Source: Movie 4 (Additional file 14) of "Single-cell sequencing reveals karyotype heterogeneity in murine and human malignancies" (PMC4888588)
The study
The authors use single-cell whole genome sequencing to measure chromosome copy numbers in individual cells of mouse T-cell lymphomas and human B-cell leukaemias. The mouse tumours arise in animals whose T cells carry a truncation of the spindle checkpoint kinase Mps1 together with loss of p53. They also film cultured cells derived from these tumours.

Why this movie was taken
It is part of live imaging that follows individual lymphoma cells through mitosis and afterwards. The cells are primary mouse T-ALL cells, probably line 1 (T302), the line named as labelled; the caption does not name it. They express H2B-GFP, which marks chromatin, shown in grey. Single panel, DeltaVision microscope, 100× magnification, one frame every 2 min. The printed clock runs from 07:30 to 17:10 (h:min), so the clip lasts 9 h 40 min. The printed scale bar appears to read 6 µm. Whether frames are projections is not stated for this movie.

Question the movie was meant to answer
How does a lymphoma cell behave in mitosis, and what is its fate in the hours afterwards?

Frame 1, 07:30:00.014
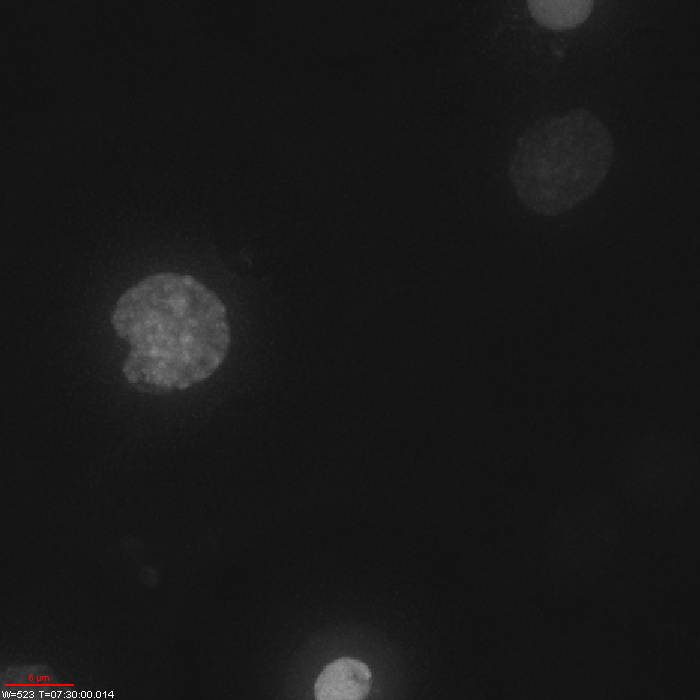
These are mouse T-lymphoma cells whose chromatin is labelled by H2B-GFP, so we see nuclei and chromosomes but not spindle, membrane or cytoplasm. Normally a cell condenses its chromosomes, attaches them to the spindle and aligns them. Mps1 at unattached kinetochores helps hold off anaphase until every chromosome is attached. In these tumours truncated Mps1 weakens that checkpoint, so a cell may separate its chromosomes too early or unevenly. Without p53, daughters with wrong chromosome numbers are less likely to arrest or die. The film asks how faithfully one cell divides and whether its progeny survive.

The central candidate is still undivided, and its nuclear outline is intact. Its large nucleus, about 10 µm across, has mottled chromatin with brighter clumps, probably including the pericentromeric heterochromatin that mouse cells gather into chromocentres. No separate chromosomes are resolved, so it is in interphase; the coarse texture would also fit G2 or very early prophase, but one frame cannot decide. The deep notch in one side is common in lymphoid nuclei, and often houses the centrosome, though that is unlabelled here. A neighbour has a dimmer, smooth interphase nucleus, probably expressing less reporter. The small, bright, rather uniform nucleus at the lower edge may be condensed and dying, which remains a guess.

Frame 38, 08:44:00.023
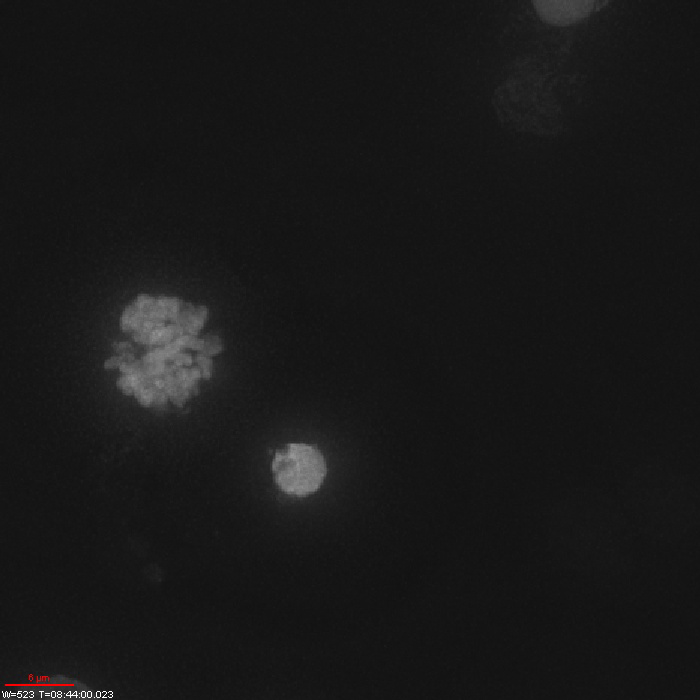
The central cell has entered mitosis and is in prometaphase, with its chromosomes released but not yet aligned. This settles the earlier doubt: the cell was probably in late G2 or very early prophase. Its chromatin was still finely mottled at 07:54. By 08:06 it had condensed into thick clumps within a rounded outline that had lost its notch, the work of condensins and mitotic kinases. By 08:20 the outline was ragged, so the nuclear envelope probably broke down between these times, letting microtubules reach the kinetochores.

At least 24 min later, the chromosomes form two bulky masses with a band and outlying arms between them, rather than a single plate. This is not clearly anaphase; a tilted view or a multipolar spindle could explain it. Cells without Mps1 activity often rush into anaphase, so this delay may reflect residual checkpoint signalling, though it is not yet unusually long.

The small compact nucleus, now nearby, stays round without fragmenting, so its death remains unproven.

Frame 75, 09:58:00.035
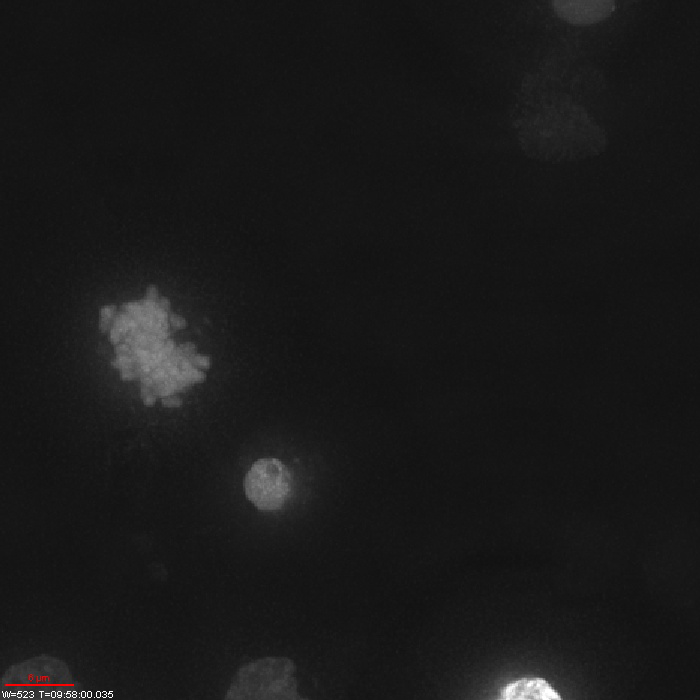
The central cell is still held in mitosis, and its chromosomes now show a band where an open rosette lay before. About 100 min have passed since probable envelope breakdown, far beyond the few tens of minutes typical of cultured mammalian cells. The two masses at 08:44 had merged into one array by 08:56, so they were not anaphase. From about 09:08 to 09:52 short, separate rods pointed outward from the centre of a disc about 10 µm wide, as in a prometaphase ring or metaphase plate seen from a spindle pole. The chromosomes may therefore have been partly aligned well before now; the rods' shortness probably reflects continued condensin action.

Between 09:52 and 09:58 the disc became a denser band about 11 by 8 µm, with protruding arms and a waist. A change this quick fits a plate turning toward edge-on, although late congression remains possible. The band is too thick and irregular for a tight plate seen edge-on, so some chromosomes may be unaligned or the plate bent. No sister sets have separated.

The delay suggests that truncated Mps1 still supports some checkpoint signalling, although slow spindle assembly or light damage could contribute.

The small compact nucleus has neither broken up nor decondensed; its pit and notch shift as it turns.

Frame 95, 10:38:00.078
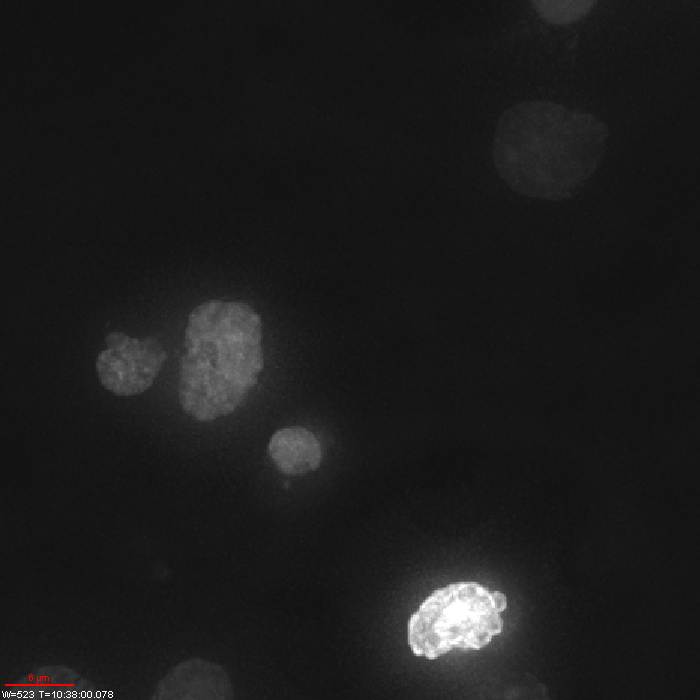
The central cell has left mitosis after about two hours and rebuilt two very unequal nuclei, so its chromatin was probably shared out unevenly. The band of 09:58 bent into a V by 10:04 and by 10:10 had opened into three groups whose chromosomes were still textured. Three joined lobes remained at 10:14–10:18, and by 10:22 a small mass had come away from a large one. By 10:38 both have rounder outlines and finer chromatin, as expected when Cdk1 activity falls, chromosomes decondense and envelopes re-form.

The V and then three groups suggest a tripolar anaphase in which two sets rejoined. The larger nucleus has about three times the smaller one's area and about four times its H2B-GFP, more uneven than an equal three-way split with two sets rejoined. In other cancer cells multipolar anaphases nearly always share chromosomes unequally (PMC2289843). Slippage out of mitosis is an alternative, since spindle poles and separating sister plates were never seen. The authors label another clip of this same mitosis tetraploidisation, which implies that the whole genome stayed in one cell. Here the nuclei stay close, even overlapping at 10:26–10:28, but without a membrane label this film cannot tell one binucleate cell from two daughters.

The compact neighbouring nucleus remains intact, with faint specks nearby. A strongly expressing neighbour has a lobed nucleus with a bud, possibly from an earlier segregation error.

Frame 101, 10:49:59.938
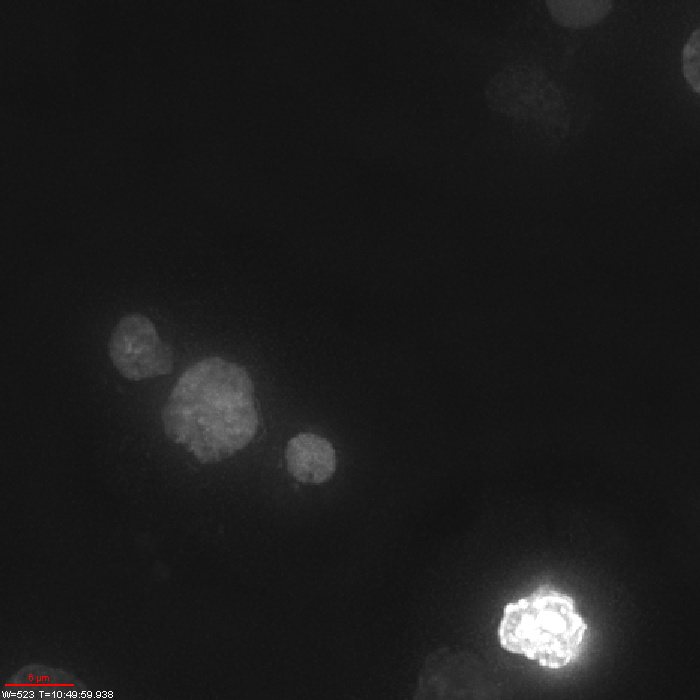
The two unequal nuclei are settling into early G1 about half an hour after mitotic exit, and neither has begun to die. The larger one has gone from an elongated, bumpy mass to a rounder nucleus about 8–9 µm across, with finer chromatin. This fits continuing decondensation inside a re-formed envelope, though turning may add to the shape change. The smaller nucleus has become smoother but keeps a dim lobe facing its partner, perhaps late-arriving chromosomes folded into the same envelope. No bridge joins the two. They remain close and still differ in projected area by more than twofold, so the imbalance has persisted, but whether cytokinesis separated them is still unresolved.

The strongly expressing neighbour moved roughly 7 µm while its nucleus reshaped every few minutes, probably as the motile lymphoid cell squeezed it. Its bud does not stay distinct, which weakens my segregation-error reading. The compact nucleus stays intact, and its dark pit could be a nucleolus excluding H2B.

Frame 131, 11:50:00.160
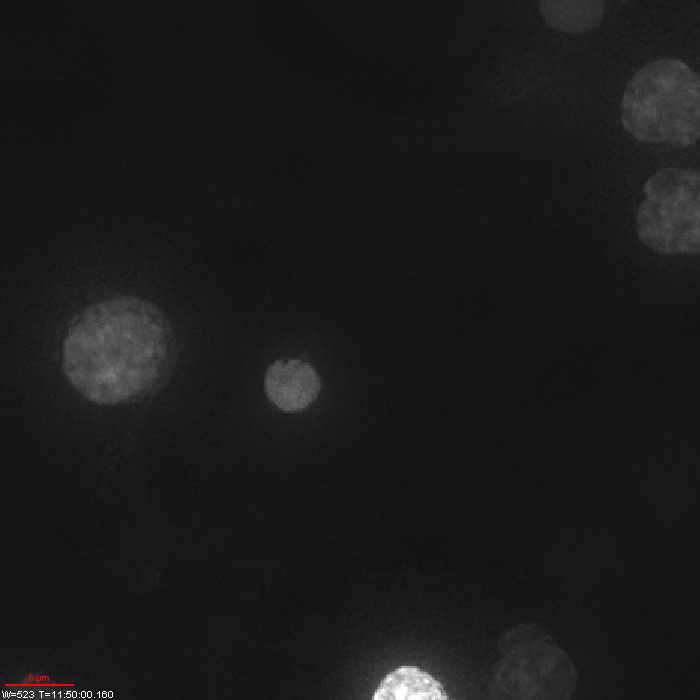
The two unequal nuclei repeatedly slide over one another and now appear as one rounded nuclear profile about 9–10 µm across, which makes a single binucleate cell more likely than two separated daughters. They abutted but were distinct at 11:00. From 11:10 to 11:16 the smaller had no separate outline, but it re-emerged by 11:20 and stood out clearly with its own contour at 11:24–11:40, before sinking back over the larger one. Its reappearance shows that the merged profile at 11:10 was overlap, not fusion, and the present round profile is probably overlap again: the dim crescent along one side may be the smaller nucleus partly covered. Incomplete or reversed cytokinesis could let microtubules or cortical forces draw both nuclei together, although two daughters lying over each other remain possible.

Small specks beside the mass at 11:10–11:20 could be micronuclei from stray chromosomes, but are no longer distinct. The chromatin is neither collapsing nor fragmenting, so about 90 min after mitotic exit this interphase cell, or pair, survives.

The compact neighbour stays about 4–5 µm wide and intact, with a small notch.

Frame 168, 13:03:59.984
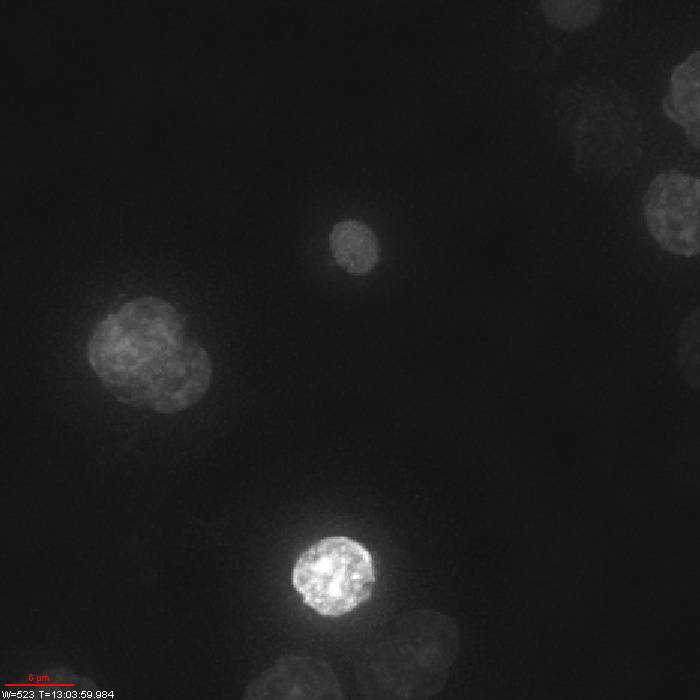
The two unequal nuclei have survived as separate bodies, confirming that the single round profile at 11:50 was overlap rather than fusion. The smaller one began to emerge as a lobe by 12:06 and had its own outline by 12:22. Since then it has slid around the larger nucleus and partly overlapped it again. Their persistent closeness favours one binucleate cell, with microtubules or cortical flow probably shifting both nuclei, though two tightly attached daughters remain possible. The smaller nucleus is also dimmer, consistent with an unequal share of chromatin. More than two and a half hours after mitotic exit, both keep mottled interphase chromatin without apoptotic collapse, so the abnormal division has not yet proved lethal.

The strongly expressing neighbour, still in interphase, crawled in while its nucleus went from lobed to deeply notched to nearly round, supporting reversible deformation during migration. The compact nucleus ended about 13 µm from where it lay at 11:50, yet stayed intact, so either passive drift or a living small cell is possible.

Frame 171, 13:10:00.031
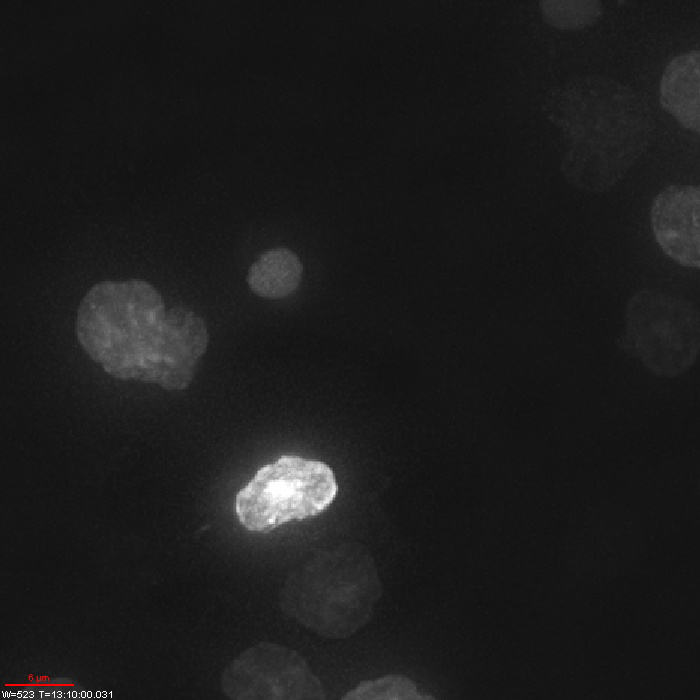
The two unequal nuclei remain separate interphase bodies and are pushed around within minutes, nearly three hours after mitotic exit. At 13:06 they abutted with clear outlines, confirming that they had not fused. By 13:08 they formed one elongated profile, and by 13:10 they overlapped at a deep notch, the smaller one with an angular edge. Cytoskeletal forces on soft, young nuclei probably drive this, but it could happen in one binucleate cell or in two attached motile daughters. Chromatin stays mottled, without apoptotic collapse.

The strongly expressing neighbour's round nucleus folded by 13:08, then stretched as it shifted about 6 µm in two minutes. Such speed suits lymphocyte crawling, but a dim cell beside it moved similarly, so adhesion or local flow may contribute. The compact nucleus travelled about 7 µm, partly while the central pair barely moved, which argues against whole-field drift but does not distinguish crawling from being carried. Its H2B-GFP has faded to about half since 07:30 at an almost unchanged size, while the central chromatin lost less than a fifth. Bleaching without replacement would fit a cell that no longer makes histones, so a persistent corpse becomes more plausible.

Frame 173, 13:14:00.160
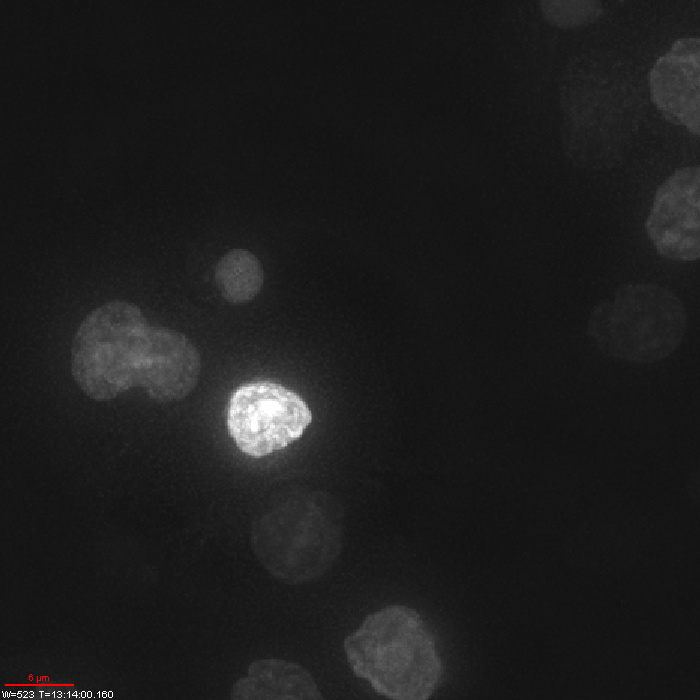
The two unequal nuclei are still being rearranged as a close pair without merging, and the cell or cells remain alive about three hours after mitotic exit. The single notch at 13:10 has become a waist with clefts on both sides, and the smaller nucleus has lost its angular edge and rounded up. The angular edge was therefore a passing deformation, not lasting damage. A brighter strip where the two meet probably marks overlapping chromatin. Whether one cytoplasm holds both nuclei remains unresolved.

The strongly expressing neighbour has moved about 6–7 µm toward the pair, its nucleus rounding with a line-like fold by 13:12, probably a wrinkled envelope, then becoming pointed without that fold. This looks like mechanical deformation rather than entry into mitosis. The two nuclei behind it shifted similarly, while the compact nucleus took a different path and the central pair moved under 2 µm. Whole-field drift therefore fails, but crawling and local flow both remain possible.

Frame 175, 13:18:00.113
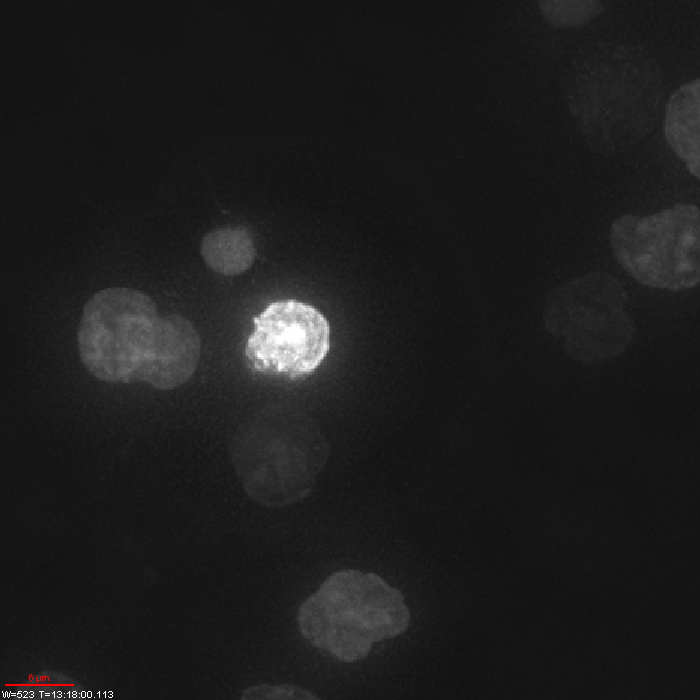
The two unequal nuclei stay a viable interphase pair just over three hours after mitotic exit, and their overlap is again changing. At 13:16 a deep cleft marked where they met. By 13:18 it is shallower and the smaller nucleus lies further over the larger, yet both contours remain traceable, so they have still not fused. Chromatin is not condensing in either nucleus.

The strongly expressing neighbour has moved about 7 µm and now lies beside the pair. Its nucleus went from pointed to blocky and bumpy, then round with a ragged edge facing the pair. Mechanical wrinkling of the envelope is likely, although movement during acquisition could also roughen the edge. Early prophase is possible, but no separate chromosomes are resolved.

The dim cell behind it kept pace, while nuclei at the far side moved the opposite way, so crawling and local flow remain open. Faint threads beside the intact compact nucleus could be debris, and do not settle whether it is dying.

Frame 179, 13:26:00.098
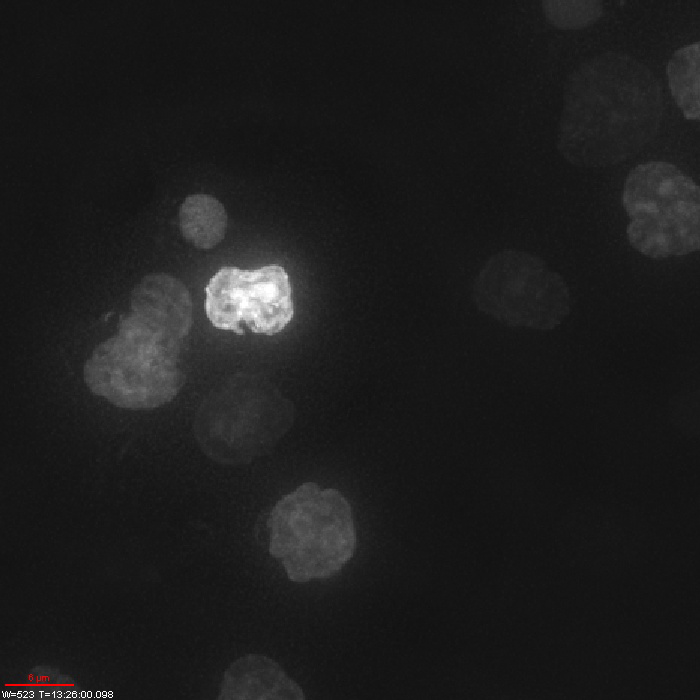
The two unequal nuclei are still alive as an interphase pair about three hours after mitotic exit, and they have pivoted around each other without fusing. The smaller one swung from beside its partner to a position over one end. Their overlap was broad and rough-edged at 13:20–13:22, then a waist reopened by 13:26, with both contours traceable. Cytoskeletal pulling inside one cytoplasm or two attached motile daughters would both fit. A curved speck now at the waist could be a micronucleus or debris.

The strongly expressing neighbour's nucleus smoothed, wrinkled into finger-like folds, split into two lobes around a deep cleft, then became notched on opposite sides. Its chromatin keeps a continuous rim with no separate chromosomes, so my early-prophase option now looks unlikely; folding of a soft envelope fits better.

This cell moved away from the pair, then jumped about 8 µm back as the compact nucleus moved similarly. The dim cell no longer kept pace, which weakens adhesion or uniform flow and favours crawling.

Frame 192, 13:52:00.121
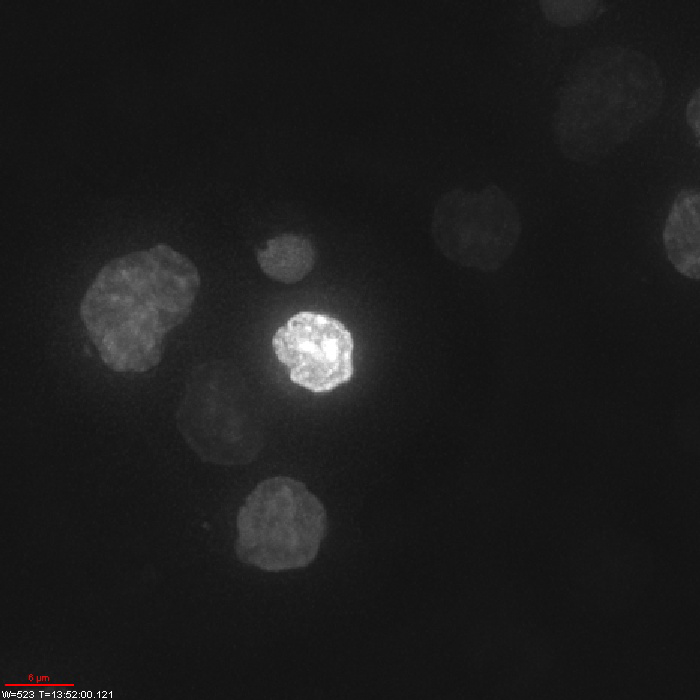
The two unequal nuclei keep turning over each other and now lie so closely packed that they form one lobed interphase mass about 10–11 µm across, still alive some three and a half hours after mitotic exit. The smaller nucleus had a traceable rim over its partner at 13:30, and opposing notches still marked the join at 13:34–13:38. By 13:44 the mass had three blunt lobes and the join was hard to follow; one deep cleft remains at 13:52. Overlap is again likelier than fusion, since separate outlines reappeared after 11:50. The curved speck from 13:26 is gone from the waist, so it remains unidentified.

A neighbour below also shows reversible nuclear shape change, putting out a lobe, becoming angular and then rounding again. Such bending is therefore not peculiar to the misdivided cell and probably reflects soft lymphoid nuclei under cytoskeletal force. The strongly expressing nucleus keeps folding and unfolding without condensing. The compact nucleus travelled about 10 µm in the last four minutes, intact but notched, so crawling or local flow remains possible.

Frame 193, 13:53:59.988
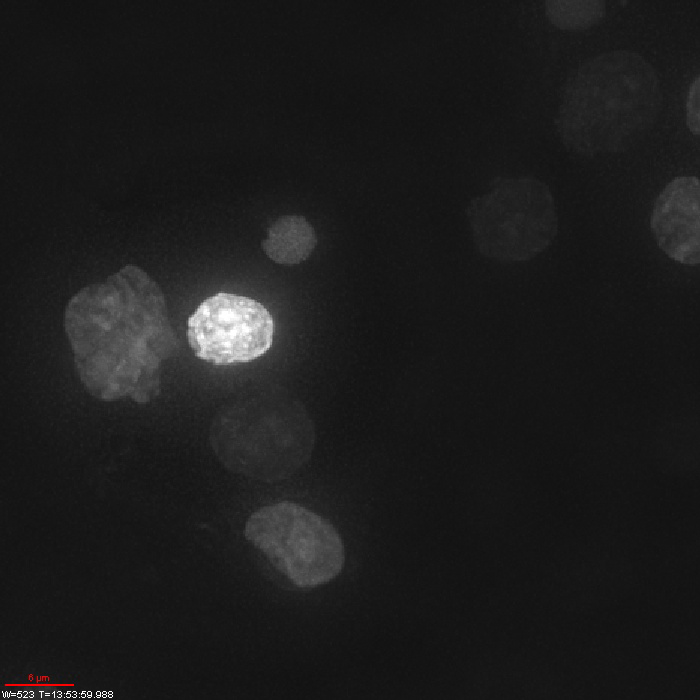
The paired nuclei of the misdivided cell are being sharply deformed but remain in interphase. In two minutes their smoothly lobed mass has become angular, with ragged knobs at one end and a dim, tapering extension toward the strongly expressing neighbour. One lobe carries fine parallel ridges, probably wrinkles in a slack envelope, although movement during acquisition could produce similar stripes. The dim extension may be a thin edge of the smaller nucleus drawn out by cytoskeletal force. Chromatin has not collapsed into dense balls, so this is not clearly apoptosis. The two contours can no longer be traced separately, which leaves fusion unproven either way.

The strongly expressing neighbour moved about 7 µm toward the pair while its folded nucleus smoothed into an oval. The dim cell near it shifted about 4 µm roughly the opposite way, and the compact nucleus moved under 2 µm, further favouring independent crawling over uniform flow. The lower neighbour's round nucleus became bean-shaped, again without condensing.

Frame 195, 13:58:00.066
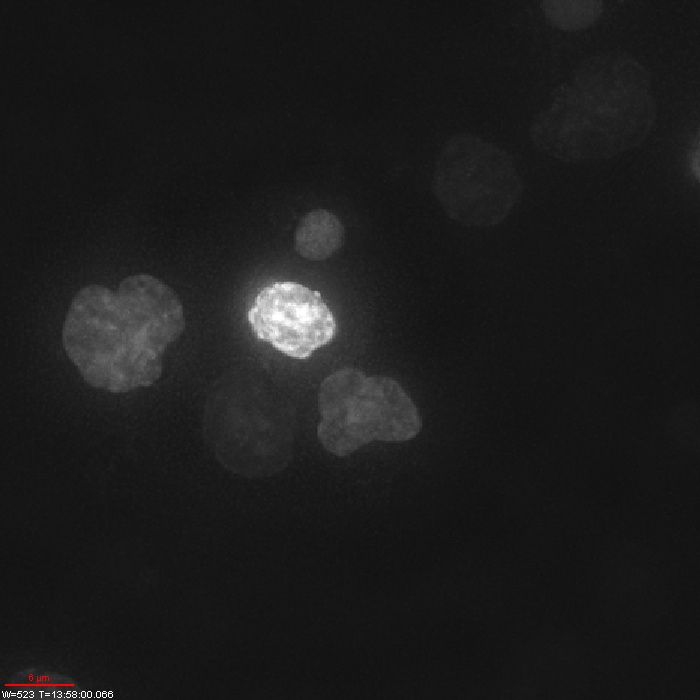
The misdivided cell's paired nuclei have recovered from the sharp deformation of 13:54, so it was transient strain rather than the start of death. By 13:56 a rounded lobe had reappeared, with a small knob facing the strongly expressing neighbour. By 13:58 the knob and the parallel ridges are gone, and smooth lobes meet at opposing notches. The rounded lobe is probably the smaller nucleus regaining its contour, but its rim is not traceable across the mass, so fusion is still not excluded. The chromatin stays mottled, about three and a half hours after mitotic exit.

The lower neighbour travelled about 10 µm in the last two minutes, a plausible lymphocyte crawling speed, while its nucleus went from a notched oval to three lobes, as expected if it is squeezed during migration. The dim cell it passed barely moved, which again argues against shared flow. The strongly expressing cell retreated about 5 µm from the pair, its nuclear edge becoming knobbly without condensation. The compact nucleus now looks round and intact, its notch out of view or smoothed.

